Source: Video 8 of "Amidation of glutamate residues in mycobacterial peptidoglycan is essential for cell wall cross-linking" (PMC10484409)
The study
The authors use CRISPR interference (CRISPRi) in Mycobacterium smegmatis to lower transcription of murT and gatD, whose enzyme complex amidates D-glutamate in peptidoglycan precursors, and test what this complex does in the cell.

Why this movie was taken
It is probably one of the time-lapses of strain mc2 155::CRISPRi-MurT-GatD with the knockdown switched on by anhydrotetracycline (ATc, 200 ng/ml); matching films have no ATc. This match rests on file number, so the treatment is not certain. Bacteria sit in a microfluidic device under flowing 7H9 medium and are imaged with a 100x objective every 10 min. The experiment used fluorescent D-amino acids (TADA, then HADA) to mark the cell wall, but the two frames checked are single-panel greyscale with no obvious label. The printed clock (hours:minutes) runs from 00:00 to 24:00. The last frame is much darker than the first; the reason is not stated. Scale bar probably 5 µm.

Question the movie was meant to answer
How do single cells and their descendants behave over 24 h under this condition, in growth, division, length and shape?

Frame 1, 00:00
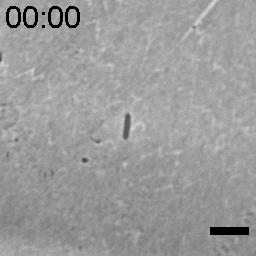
A single *Mycobacterium smegmatis* rod is starting the film as the likely founder of a lineage, intact and apparently early in its cell cycle: it is straight, evenly dense, about 3.3 µm long if the bar is 5 µm, with no visible constriction, bulge or branch. A dark body cut off at the field's edge may be another cell.

Mycobacteria are known to elongate by inserting new wall near their poles, usually faster at the old pole, and to divide by building a septum and splitting. Their wall is peptidoglycan tied to arabinogalactan and mycolic acids, and it must hold turgor while it is extended. MurT and GatD work together on the precursor lipid II: GatD frees ammonia from glutamine, and MurT uses ATP to amidate the D-glutamate of the stem peptide. This amidation helps transpeptidases crosslink new strands, and depleting the pair in BCG, another mycobacterium, left more uncrosslinked wall (PMC11132681).

If ATc is present, dCas9 should block new murT-gatD transcription, but existing enzyme and already amidated wall would persist until diluted or turned over, so any defect should probably emerge over generations, perhaps first at poles and septa, where wall is newest. The normal shape here therefore cannot show whether the knockdown is on. Growth, division and integrity over 24 h are the test.

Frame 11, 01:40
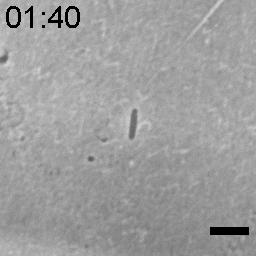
The founder is elongating without dividing, so it is metabolically active and building new wall. It has lengthened from about 3.3 to 3.8 µm, roughly 17% in 100 min, while keeping its width. Against nearby fixed specks, both ends have advanced, the upper one by about 0.4 µm and the lower by perhaps 0.15 µm. That fits the unequal polar insertion known in mycobacteria, although a slight slide of the cell could mimic the asymmetry, and its old pole cannot be identified.

At this rate, length would double in about 7 h, against roughly 3 h for well-fed *M. smegmatis*. Recovery from loading, or the culture conditions, could explain the slow start. Two founders in the study's faster-growing films (Videos 5 and 6, treatment not stated) also gain only about 35-45% in cell area over their first two hours, so much of the slow start is probably shared and early knockdown need not be invoked. The straight outline, even density and lack of bulging indicate that new wall is still holding turgor, probably with lipid II amidated by existing MurT-GatD if ATc is present. No constriction marks a division site yet.

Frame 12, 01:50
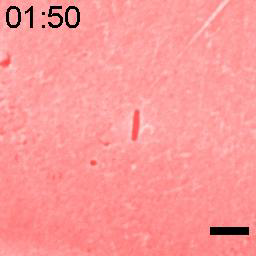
The founder shows no resolvable growth or shape change over these 10 minutes. It is still a straight, intact rod of about 3.8-3.9 µm with no constriction or bulge. At its earlier pace it should add only about 0.06 µm, below what can be measured here, so this does not indicate a growth arrest.

The whole cell has, however, shifted by about 0.35 µm along its axis relative to the fixed surface marks, both ends moving the same way. A change of medium could have nudged it along the surface, so it is not rigidly held, and tip positions before and after this moment cannot be compared directly.

The new signal is not a response by the cell, because it also fills cell-free areas to the limit of the display. It is probably TADA arriving in the flowing medium. TADA is a D-amino acid that transpeptidases exchange into peptidoglycan stem peptides, so the cell may now be starting to take it into its wall. With free dye this bright, no wall-bound pattern can be seen, and nothing here reports MurT-GatD-dependent amidation.

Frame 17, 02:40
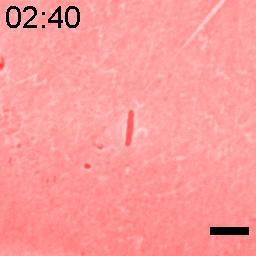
The founder is still building wall, and its elongation has probably sped up. It has grown from about 3.9 to 4.5 µm, roughly 17% in 50 minutes, at unchanged width. Length would now double in about 4 h rather than 7 h, although a measuring error of about 0.1 µm leaves this uncertain. The gain favours recovery from a slow start over early failure of wall synthesis.

Relative to fixed specks, both tips advance, the upper by about 0.36 µm and the lower by about 0.28 µm. Growth is therefore bipolar, and the upper pole's lead over this interval is small. Because the cell has already slid once along the surface, the difference is too slight to name the old pole.

The rod stays straight and evenly dense, without a bulge or constriction, so its growing tips still hold turgor and no septum is visible. If ATc is present, remaining MurT-GatD probably still supports synthesis. Free dye hides any polar labelling pattern that might test this. The body at the edge moves only with stage drift.

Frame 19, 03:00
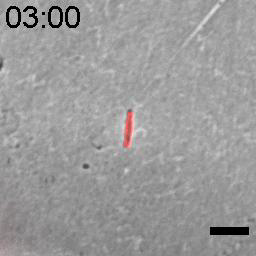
The founder has put TADA into its wall and kept it as free dye is washed away. The haze clears across the field as an advancing front until the cell alone stays labelled, as expected of dye bound covalently to peptidoglycan. Free dye was present from 01:50, so labelling took about an hour and overlapped growth.

Signal runs along both sides and around the lower end. In *M. smegmatis*, L,D-transpeptidases exchange such probes into older sidewall as well as at the poles (PMC6231781, PMC6191288), which could explain this reach beyond the growing tips. It shows active transpeptidases, not the amidation state of the wall.

The upper tip has a short unlabelled cap of about 0.3 µm, perhaps wall added since the dye left. However, that is long for roughly 10 minutes' growth, and image compression sharpens the edge of the label enough to exaggerate it. The founder is now about 4.9 µm long, still straight and without a visible constriction. The edge body retains no label, which weakens the case that it is a living cell.

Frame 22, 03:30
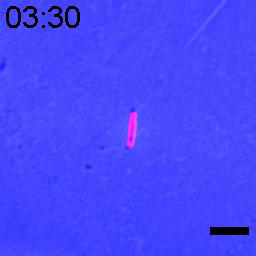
The founder is still extending, and its growing upper pole is probably adding wall made after the TADA pulse. It has gone from about 4.9 to 5.3 µm in 30 minutes, close to its recent pace. Its upper tip advances about 0.3 µm against the surface marks while the upper edge of the label stays put, so the unlabelled cap has lengthened from roughly 0.3 to 0.5 µm. That makes the case for fresh polar wall a little stronger. The smaller bare margin at the lower pole could come from the sideways offset of the label alone.

TADA along the sides dims, then returns strongly; bound peptidoglycan label would not vanish and reappear this fast, so this is display scaling rather than wall turnover.

HADA has probably just entered the medium, since the new signal fills cell-free areas. Transpeptidases should now be able to incorporate it, but no wall-bound HADA is distinguishable yet. The rod remains straight, without a bulge or septum, so no knockdown defect shows.

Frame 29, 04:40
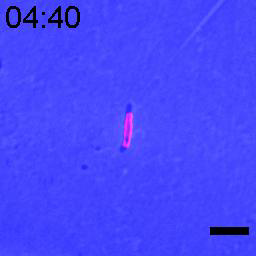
The founder is lengthening by adding wall at both poles while its older sidewall stays fixed in length. It has grown from about 5.3 to 6.2 µm in 70 minutes, yet the TADA-labelled segment remains about 4.6 µm and moves only with the nearby specks. A sliding cell would have carried its label along, so the tip advance in this interval is growth. The label's edges are only good to about 0.2 µm, but that is much less than the gain.

The upper cap has extended from about 0.55 to 1.0 µm and the lower from about 0.2 to 0.45 µm. The upper pole is therefore clearly the faster one now, which supports but does not prove that it is the old pole. HADA probably remains in the medium, and its haze would hide incorporation into these caps.

The cell is about 1.9 times its starting length without a visible septum, not yet abnormally long for *M. smegmatis*. Its rod-shaped new poles suggest that wall assembly still withstands turgor; if ATc is present, pre-existing MurT-GatD probably still helps.

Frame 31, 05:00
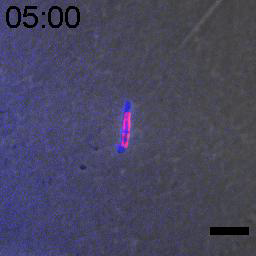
The founder has probably begun building a septum while both poles keep growing. As free HADA washes out, bound label becomes distinguishable: it fills the two TADA-free caps and forms a narrow band across the TADA-labelled body. This agrees with wall made or remodelled after the TADA pulse at the tips, and with new cross-wall at the band. HADA haze could have hidden an earlier septum, so its first appearance here does not time its start. With only one frame showing it and no constriction, division is not yet certain.

The band lies about 60% of the way from the upper, faster-growing pole, so the upper daughter would be longer. *M. smegmatis* often divides this unequally. The cell is now about 6.6 µm long, while the TADA segment remains about 4.6 µm, so growth is still polar. If ATc is present, residual MurT-GatD activity may suffice, but probe incorporation cannot report amidation.

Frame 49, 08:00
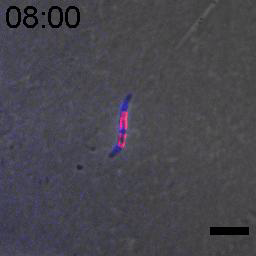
The founder keeps adding wall at both poles but still has not separated into daughters after 8 h. It has grown from about 6.7 to 8.8 µm, fastest before about 06:30-07:00 and slowly afterward, while the TADA-labelled segment stays near 4.6 µm. Most of the slowing is at the upper pole, which drops from about 0.5 to 0.25 µm per hour. The HADA band persists for three hours at the same place within the TADA segment and now interrupts it more clearly. This strengthens the septum reading and suggests that daughter separation is late: in a faster-growing film of the study with both labels (Video 6), paired new poles already flank the division site by about 06:30. Label cannot show whether the cytoplasm is already divided.

Darker, HADA-poor tips emerge beyond the HADA-labelled caps, as expected if wall made after the pulse is pushed out from the pole.

The new poles keep a rod's width but bend away from the old body, the lower one most sharply. Founders in the faster films bend too, so the curve is not by itself a sign of weak wall. Slowed growth and delayed division would fit MurT-GatD depletion, but other stress remains possible. The cell shows no bulge or lysis.

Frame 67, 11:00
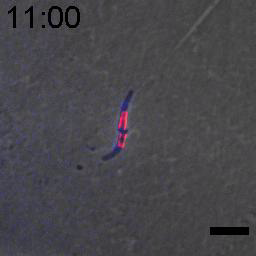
The founder is now growing mainly at its lower pole and is only beginning to show new outgrowth at its division site after 11 h. It has gone from about 8.9 to 10.3 µm, with the lower tip advancing about 0.9 µm against 0.5 µm for the upper. The early asymmetry has reversed because the upper pole slowed, from about 0.5 µm per hour before 07:00 to about 0.15, while the lower kept close to 0.3. A lower pole starting late, as new poles are known to do, would not explain this alone. The two halves flanking the band are becoming more equal.

The TADA segment remains about 4.6 µm, and the HADA-poor tips lengthen beyond the older caps, so extension remains polar. Overall growth is slow, probably needing about 14 h to double length.

The band now interrupts TADA almost across the cell's width and, from about 10:30, sticks out slightly on both flanks. A maturing septum whose new poles are starting to push outward would look like this; so would septal wall bulging under turgor. The lower pole keeps bending, yet no lysis shows.

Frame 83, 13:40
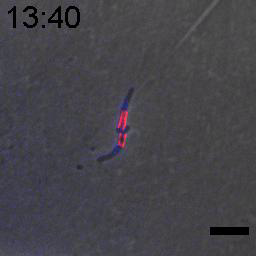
The founder is growing outward at its division site on both flanks while both end poles keep extending slowly. The outgrowths now project clearly beyond the TADA-labelled body, most strongly as a small knob on one flank, and together span perhaps 1.6 µm against about 1.25 µm at 11:00.

Two opposed outgrowths at one septum are probably the new poles of two daughters, each blocked end-on by its sister and so pushing out sideways. In the study's faster-growing Video 6, the two daughters' new poles emerge on opposite flanks in the same way and then grow past each other, so this geometry need not be a defect. Septal wall yielding to turgor, or branching from a septum that cannot split, would look similar at this size. What stands out is the timing: the outgrowths come some five to six hours after the band first became visible.

Length has risen from about 10.3 to 11.3 µm, so doubling would now take roughly 20 h. The lower tip advanced about 0.6-0.7 µm against 0.3 µm for the upper. The TADA segment stays near 4.6-4.7 µm, so old sidewall is not stretching, and no lysis shows. Slow growth would fit MurT-GatD depletion, but nothing here reports amidation.

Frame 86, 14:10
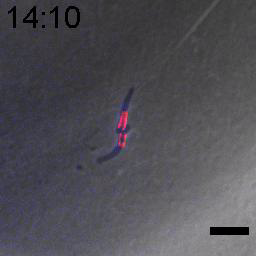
The founder's lineage shows no resolvable growth or further outgrowth over these 30 minutes. At its recent pace it should add only about 0.2 µm across both end poles, close to the measuring error, so the unchanged length of about 11.3 µm does not show an arrest. The TADA-labelled halves still flank the division site end to end, and the knob on one flank is no larger within error, so whatever pushes it out, new pole growth or yielding septal wall, works slowly. Nothing suggests that turgor is about to burst the cell.

HADA in the caps looks weaker against the unlabelled tips, but the background brightens unevenly across cell-free areas over the same period, so this is probably a contrast change rather than loss of bound label or wall turnover. The halves staying aligned does not show whether the daughters have already divided, because sister cells can remain in contact for some time after division (PMC6978421).

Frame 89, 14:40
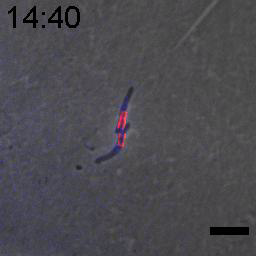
The founder's lineage is extending the outgrowth at its division site, and slow growth at the end poles has probably continued. Against the nearby fixed speck, the lower tip has advanced about 0.2 µm and the upper perhaps 0.1 µm, bringing total length to roughly 11.5 µm. That is close to the measuring error but matches the pace before 14:10, so it supports continued growth rather than arrest.

The HADA-labelled caps stand out clearly again as the uneven background evens out. This supports a contrast explanation for their earlier weakening: the label stayed bound in the peptidoglycan.

At the division site, the knob now looks slightly longer and tilts toward the upper half, while the short outgrowth on the opposite flank persists. A daughter's new pole turning to grow past its sister would tilt this way; septal wall yielding to turgor should not favour one direction, though a small focus shift could add to the look. The TADA-labelled halves have not moved apart, and no lysis shows. Division here looks late and slow rather than blocked, with MurT-GatD depletion a plausible but unproven cause.

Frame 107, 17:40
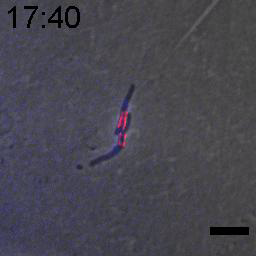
The lineage is building a third growing tip at its division site, and this tip extends faster than either end pole. The knob has lengthened from about 1 to 2.3 µm in 3 h into a narrow rod lying along the upper half, while the lower tip gained about 0.9 µm and the upper 0.4 µm. Steady, directional growth at rod width argues against septal wall merely yielding to turgor. It carries no visible TADA, so it is new wall, and the TADA segment stays near its earlier length.

It is probably a new pole of the lower daughter, blocked end-on by its sister and so growing past it. The opposite flank's short knob, now pointing downward, fits the upper daughter's new pole, growing much more slowly. In Video 6 sister poles pass each other in just this arrangement, so the first division has probably been completed. A branch remains possible: in *M. smegmatis* lacking the septal hydrolase Ami1, cells that fail to separate form extra poles at the septum (PMC5430687).

The new tip's roughly 0.4 µm per hour shows that polar wall synthesis can still be fairly quick here. Counting only end-to-end length now understates growth. No lysis shows.

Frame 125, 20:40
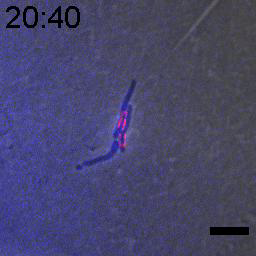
The lineage is extending all three tips and is dividing a second time where the lower arm bends away from the TADA-labelled body. In 3 h the side rod gained about 1 µm, the lower tip about 0.8 µm and the upper about 0.5-0.6 µm, so the side rod has slowed but keeps a small lead. It keeps its rod shape and carries no visible TADA.

Since about 19:40, the lower arm's inner end has come to lie beside the lower TADA half, which now finishes in its own free, blunt tip. The old knob, growing down the same flank, is not the cause: a bright gap of about half a micrometre separates its tip from the arm's inner end from about 20:00 to 20:40, so these are two separate free ends. The arm has thus become a cell of its own, with a new pole growing past its neighbour, just as at the first division site. A faster lineage (Video 6) divides at a similar bend in the same way.

HADA brightness rises over cell-free areas too, so it does not show new incorporation. The TADA segment stays near 4.6 µm and no lysis shows. Division therefore continues, slowly; this is consistent with MurT-GatD depletion but not specific to it.

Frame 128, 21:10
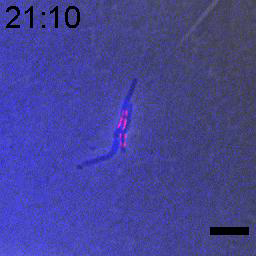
Two cell ends of the lineage are meeting beside the lower TADA half. The bright gap that separated the old knob, growing down from the first division site, from the inner end of the lower arm, growing up from the second, narrows over these 30 minutes and is no longer visible by 21:10. Two young poles advancing toward each other would close it; the frames do not suggest that the cells fuse.

The outer tips should each add only about 0.1-0.2 µm at their recent pace, close to the measuring error, so the lack of clear extension does not show an arrest. The lower TADA half still ends in its own blunt tip beside the arm, so the second division site persists and was not a momentary focus effect.

HADA now appears almost continuous along the arm from the bend up toward the old knob. Part of the inner arm is older, pulse-labelled wall from the lower pole, but the stronger background HADA signal blurs its boundary. That brightening also fills cell-free areas, so it reports no new transpeptidase incorporation. The TADA-labelled halves remain side-wall remnants, and no lysis shows.

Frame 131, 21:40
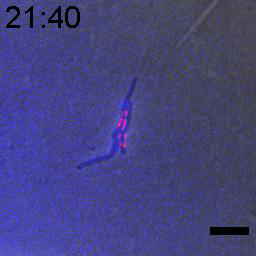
The two young poles that met beside the lower TADA half are now slipping past each other. The knob's tip is displaced outward by about half a micrometre, and the lower arm's inner end lies between it and the lower TADA half. This is what would be expected when two rigid rods keep growing into the same space: neither tip gives way, so one cell is pushed aside. It also shows that the knob and the arm are separate cells rather than one joined wall.

The bend of the arm looks slightly sharper, perhaps because growth of its inner end loads the arm like a strut, but the corner has hardly moved and the change is close to the measuring error. The arm's outer tip is nearing the fixed dark speck on the surface, which could add resistance.

The upper tip and side rod gain no more than the measuring error, which does not show an arrest. HADA background dims across cell-free areas, so it reports no wall turnover. No lysis or bulging shows: the wall still holds turgor, whether or not MurT-GatD is depleted.

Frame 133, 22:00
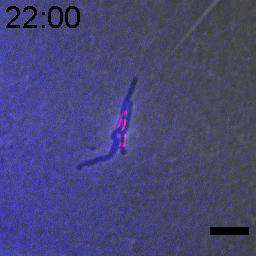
The lineage's lower arm is still advancing at its outer end, by about 0.15 µm in these 20 minutes, and it now touches the fixed dark speck that has lain on the surface since the start. That speck is not part of the cell. The other outer tips move no more than the measuring error, roughly the gain expected at their recent pace, so this does not show an arrest.

The slightly sharper bend in the arm holds through 22:00, and the knob still overlaps the side of the arm, so the two neighbouring cells remain pushed past each other.

Below the lower TADA half, the blunt tip now stands out as a dark stub about 0.8 µm long, up from about 0.5 µm at 20:40, without TADA and apparently poor in HADA. Wall made after both pulses would look like this, so it is probably the second new pole formed by division at the bend. Lengthening on both sides of that site means that this lineage can still complete divisions while its cells stay clustered, whether or not MurT-GatD is depleted. No lysis shows.

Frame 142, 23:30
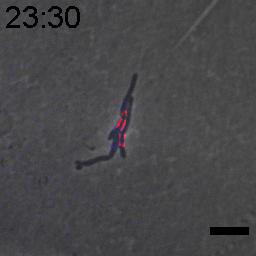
The lineage keeps extending all its free tips, and the lower arm grows past the fixed speck in its path. The arm's outer tip gains about 0.65 µm in 90 minutes, deflecting slightly so that it slides along the speck rather than stopping. From about 22:50 the two together look like a two-lobed end, but one lobe is the speck, which has not moved since the start; the arm's own tip stays single and rod-shaped. Polar wall growth is therefore strong enough to carry the cell past a small obstacle, and no tip splitting or branching is shown.

The upper tip and side rod each gain roughly 0.4-0.5 µm. The stub below the lower TADA half lengthens from about 0.8 to 1.2 µm without either label, confirming an active new tip. The old knob shows its own free end, separate from the HADA-labelled inner arm. Two new poles therefore grow from each of the two division sites, which makes two completed divisions the best reading.

HADA haze clears from cell-free areas too, while bound label remains. The cells stay clustered, without visible lysis.

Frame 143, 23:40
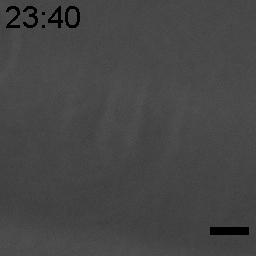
The lineage cannot be followed at 23:40, and its disappearance is not evidence of death. The cells, the TADA in their walls and the fixed marks around them all vanish together within 10 minutes, which points to lost focus or a displaced field. Three companion films of the study (Videos 7, 9 and 10) lose their cells at the same clock time, so the cause lies in the shared recording and not in this lineage. Lysis would not erase the surroundings, and even a burst mycobacterium would be expected to leave a labelled wall shell, because TADA is bound covalently to peptidoglycan. The remaining faint, blurred streaks cannot be assigned to any cell.

At their recent pace, the tips would have gained only about 0.05-0.1 µm each, so little growth information is lost. The last reliable state is therefore 23:30: a clustered, unlysed lineage, probably of at least three cells, still extending several tips.

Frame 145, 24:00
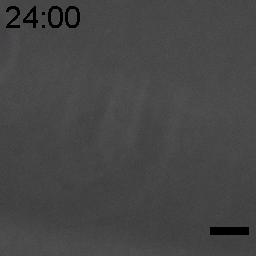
The lineage's fate in these last 20 minutes is unknown, because neither the cells nor their wall-bound TADA come back into view. The faint blurred streaks stay in roughly the same places and change no more than the flicker between frames, so they show neither growth nor death. A weak tint at the field's edge could be defocused label, but it cannot be assigned to a cell.

The biology therefore ends at 23:30. By then, well-fed *M. smegmatis* doubling about every 3 h could have passed through seven generations, and single founders in the study's Videos 5 and 6 had filled much of the field with crowded colonies. This founder instead grew slowly from its poles, formed a persistent cross-band, and probably completed only two divisions, whose new poles grew past their sisters. Its old sidewall kept its length, and no lysis was seen. Wall synthesis and division thus continued but fell far behind, as MurT-GatD depletion could cause. One lineage of uncertain ATc treatment, without a confirmed matched control, cannot establish that.

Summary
This *M. smegmatis* lineage kept building wall at its tips for 23.5 h but grew and divided slowly. MurT-GatD normally amidates lipid II, and in BCG its depletion leaves more uncrosslinked wall (PMC11132681).

The founder grew from about 3.3 µm (00:00) to 8.8 µm (08:00) and 11.3 µm (13:40), if the bar is 5 µm. It took TADA into its wall by 03:00. The labelled sidewall then stayed about 4.6 µm long while unlabelled wall appeared at both poles, so extension was polar. HADA marked caps and a cross-band, probably a septum, by 05:00.

Growth slowed after about 07:00, mostly at the upper pole. From about 10:30 outgrowths appeared on both flanks of the band, and by 17:40 one had become a rod growing along the upper half: probably the new poles of two daughters passing each other. A second division followed at the lower bend about 19:40, with new poles on both sides of it. No lysis was visible by 23:30, after which the view was lost.

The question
The movie largely answers the question for one founder: near-normal early growth (00:00 to 05:30), a probable septum by 05:00, late outgrowth of new poles (10:30 to 13:40), and a small cluster, probably of at least three cells, by 23:30. Cytoplasmic separation is invisible, so the division count is an inference, and frames from 23:40 to 24:00 show no fate. Videos 7, 9 and 10 lose their cells at the same time.

Comparison sharpens what is unusual. Founders in the study's Videos 5 and 6 (treatment not stated) roughly double in area by 05:00, as this one does, but more than twentyfold growth follows by 23:20, against about sevenfold here. Their cells also bend and grow alongside their sisters, so slowness and late division, not cell arrangement, distinguish this lineage. The movie does not establish the cause. MurT-GatD depletion fits, but ATc treatment is uncertain, only one lineage is followed, and differences between recordings could contribute.

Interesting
First, growth fell behind only after about 06:00 to 07:00. A delay is expected if existing MurT-GatD and amidated wall must first be diluted. The timing is well supported, the cause is not. Restoring guide-resistant murT-gatD under ATc, and measuring amidation over time, would test it.

Second, the faster pole switched: the upper led early, the lower after about 07:00. The upper slowed from about 0.5 to 0.15 µm per hour, while the lower kept near 0.3. A late-starting lower pole alone cannot explain this. Perhaps the fastest pole uses up properly amidated precursor first, or loses growth machinery to the septum. Both are guesses; tagged Wag31 and a probe for uncrosslinked wall, with and without ATc, could separate them.

Third, new poles at the division site grew at about 0.4 µm per hour (14:40 to 17:40), faster than the end poles beside them, yet they appeared some five hours after the band. Late septal splitting is a likely cause. Completed division is probable, but a branch from an unsplit septum is not excluded. A membrane dye and cytoplasmic photobleaching could distinguish them.

